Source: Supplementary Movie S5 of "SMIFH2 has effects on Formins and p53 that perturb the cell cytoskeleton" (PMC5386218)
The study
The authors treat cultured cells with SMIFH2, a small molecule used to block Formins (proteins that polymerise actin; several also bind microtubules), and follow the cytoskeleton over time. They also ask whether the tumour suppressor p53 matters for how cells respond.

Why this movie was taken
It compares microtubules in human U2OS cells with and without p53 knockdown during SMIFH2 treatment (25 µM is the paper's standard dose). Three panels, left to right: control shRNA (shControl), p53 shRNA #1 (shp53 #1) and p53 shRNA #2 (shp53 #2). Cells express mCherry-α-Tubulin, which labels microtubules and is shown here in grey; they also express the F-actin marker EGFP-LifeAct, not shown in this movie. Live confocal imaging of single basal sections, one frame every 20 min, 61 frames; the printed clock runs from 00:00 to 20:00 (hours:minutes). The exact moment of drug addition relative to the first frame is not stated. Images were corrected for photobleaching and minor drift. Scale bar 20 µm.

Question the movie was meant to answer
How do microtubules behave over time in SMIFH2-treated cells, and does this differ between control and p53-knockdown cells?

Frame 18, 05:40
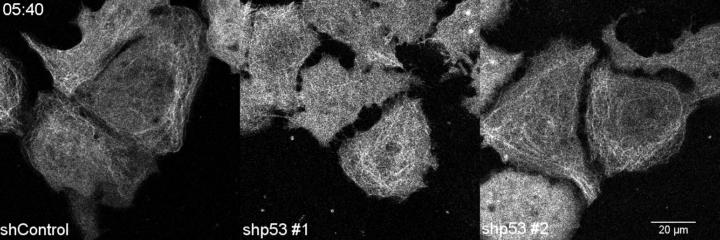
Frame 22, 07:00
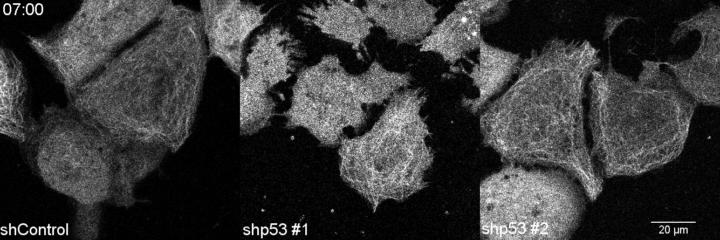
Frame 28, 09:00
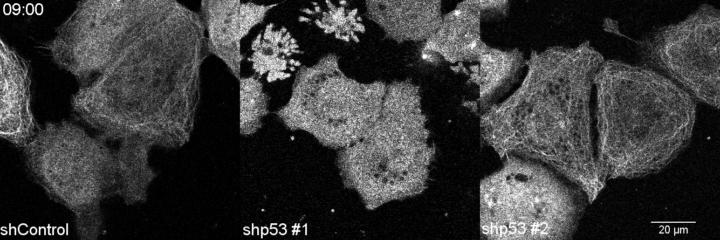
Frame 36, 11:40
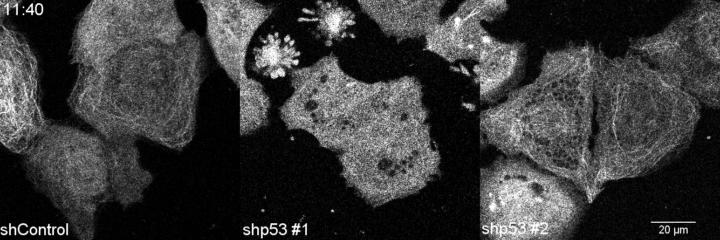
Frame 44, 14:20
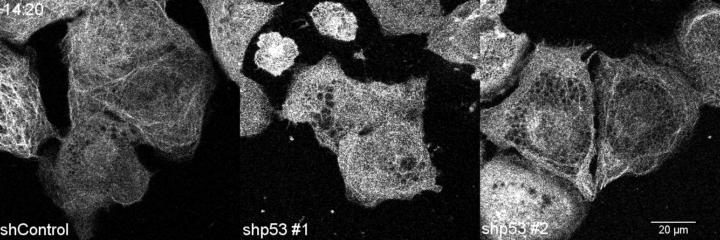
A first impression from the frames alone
Nuclei that first excluded tubulin lose their dark contrast, and recovered cells show a grainy tubulin-positive disc inside the perinuclear ring. Seen: nuclei start as dark ovals. In the diffuse phase they become untraceable, even in flat cells. Around 10:00-14:20 the left large shp53 #2 cell has a central disc at least as bright as its vacuole-crowded surroundings. After recovery, the disc inside the ring of the middle shp53 #1 cell is evenly grainy and brighter than the vacuole-rich halo beside it (18:00-20:00). Known: soluble tubulin is normally kept out of interphase nuclei, and nuclear tubulin has been reported in some cells after microtubule disruption. Inference: depolymerised tubulin may enter the nucleus and partly stay there. A section passing through cytoplasm below the nucleus, or the bleach-correction gain, could give the same picture.

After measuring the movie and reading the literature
Vanishing dark nuclei: probably a basal-slice effect
In five of six tracked cells the dark, tubulin-free nucleus fades from view during drug treatment, and in three it returns; with no nuclear marker the cause is untested, but a thin bottom slice that stops cutting the nucleus explains it better than tubulin entering the nucleus.

What cannot be settled comes first: these live cells have no nuclear marker and one focal plane, so nobody can see where the nucleus is in mid-movie. The test I hoped would separate the explanations came out mixed.

An interphase nucleus normally keeps tubulin out and looks like a dark oval. The first reader saw the ovals fade in SMIFH2, a bright disc later, and suggested that freed tubulin enters the nucleus and partly stays.

The fading is real in 5 of 6 tracked cells, including the one control; the sixth darkens instead. The disc in the left shp53 #2 cell is real too, 1.19-1.25 times its surroundings, but those are full of vacuoles, and it only matches the brighter strands between them (1.01-1.08).

The claim that tubulin stays after recovery fails where it was made. Three of six cells end dark again, near their starting ratios (0.55-0.70), and the middle shp53 #1 disc is equal to or dimmer than its halo at 18:00-20:00. Of the others, the lower-left shp53 #2 cell stays diffuse and centre-bright, the control region ends bright under filaments, and the right shp53 #2 cell ends at 0.84.

Why does contrast vanish? A slice sliding off a nucleus should shrink a still-dark patch; entry should brighten a patch of constant size. Two of five losing cells shrink with a dark core, one (left shp53 #2) brightens first, and two are uninformative. However, that same left cell keeps its filaments while losing contrast, and its neighbour changes the other way, so neither total depolymerisation nor a field-wide change explains it. Bleach correction is multiplicative and cannot.

The source paper tips the balance. Movies are single basal sections, whereas whole-depth projections of parental U2OS in Fig. 1A show dark nuclei with diffuse tubulin at 2 and 4 hours, and less clearly at 8. Against this, nuclei are hard to see in p53-null HCT116 at 8 hours and in many MEFs at 2 and 8 hours, and knockdown U2OS are shown fixed only untreated.

The nearest paper opened, PMC6451007, finds that U2OS nuclei gain GFP-tubulin when export is blocked; PMC9190298 shows beta-I tubulin kept out of nuclei in nocodazole. Depolymerisation alone therefore need not let tubulin in.

Conclusion: a real contrast change, most likely (about 72%) an optical-section effect; nuclear lifting is inferred and reversible entry (about 12%) remains open. A z-stack with a DNA dye would decide.

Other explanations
1. Soluble tubulin enters the nucleus and leaves on recovery (about 12%). For: ratios rise to 1.0-1.3 and fall; filling pattern in left shp53 #2; unclear nuclei in p53-/- HCT116 and MEFs; GFP-tubulin rises in U2OS nuclei when export is blocked (PMC6451007). Against: Fig. 1A at 2-4 h; loss in a cell that keeps filaments; shrinking dark-core patch in 2 of 5; beta-I stays out of nuclei in nocodazole (PMC9190298).
2. Enters and partly stays after recovery (about 4%). For: none of the 3 recovered cells, but the still-diffuse lower-left shp53 #2 cell remains centre-bright. Against: the 3 recovered cells end near their starting ratios; disc not brighter than halo at 18:00-20:00.
3. Filaments or centrosome above or below the nucleus fill the disc (about 10% as main cause). For: rim and lag-2/3 texture in left shp53 #2 at f43, 45, 55, 59; early middle shp53 #1 and late control regions. Against: diffuse shp53 #1 cells have none.
4. Bleach-correction gain (under 1%): multiplicative.
5. Stage defocus (about 1%): widths mostly steady; neighbours move oppositely. Speck brightness does rise over time and is unexplained.

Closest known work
Nearest opened: PMC6451007 (passages). Same: U2OS, tagged tubulin, nucleus versus cytoplasm; CRM1 export keeps tubulin out and leptomycin B raises it; plant tubulin enters on cold and leaves on rewarming. Different: needs export block in U2OS; no SMIFH2. Left as new: only the idea that SMIFH2 alone could do it, which is not shown here. 
PMC9190298 (passages): with nocodazole, beta-I is widespread except in nuclei, beta-II stains nuclei; other cells, isotype-dependent. 
PMC5386218 (source): dark nuclei in fixed SMIFH2-treated U2OS, not discussed. 
PMC10218792 (passages) and PMC8651680 (passages): SMIFH2 review and another microtubule-destabilising drug; no nuclear tubulin in the passages read. 
Akoumianaki 2009, cited in PMC6451007, has the closest title but was not found by search and not read.

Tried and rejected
Ratios use hand-placed, interpolated centres and are sensitive to filaments, centrosomes and vacuoles, so only large trends are used. LifeAct as a nuclear marker failed: clear in shp53 #2 at f1 but not trackable later. Speck brightness rises about 1.4-2 fold or more with mostly steady widths; not read as focus drift. Texture does not separate nucleoplasm from cytoplasm. My first version used the shrinking-patch test from one cell; in all cells it is 2 for, 1 against, 2 uninformative, so it is no longer treated as key evidence.

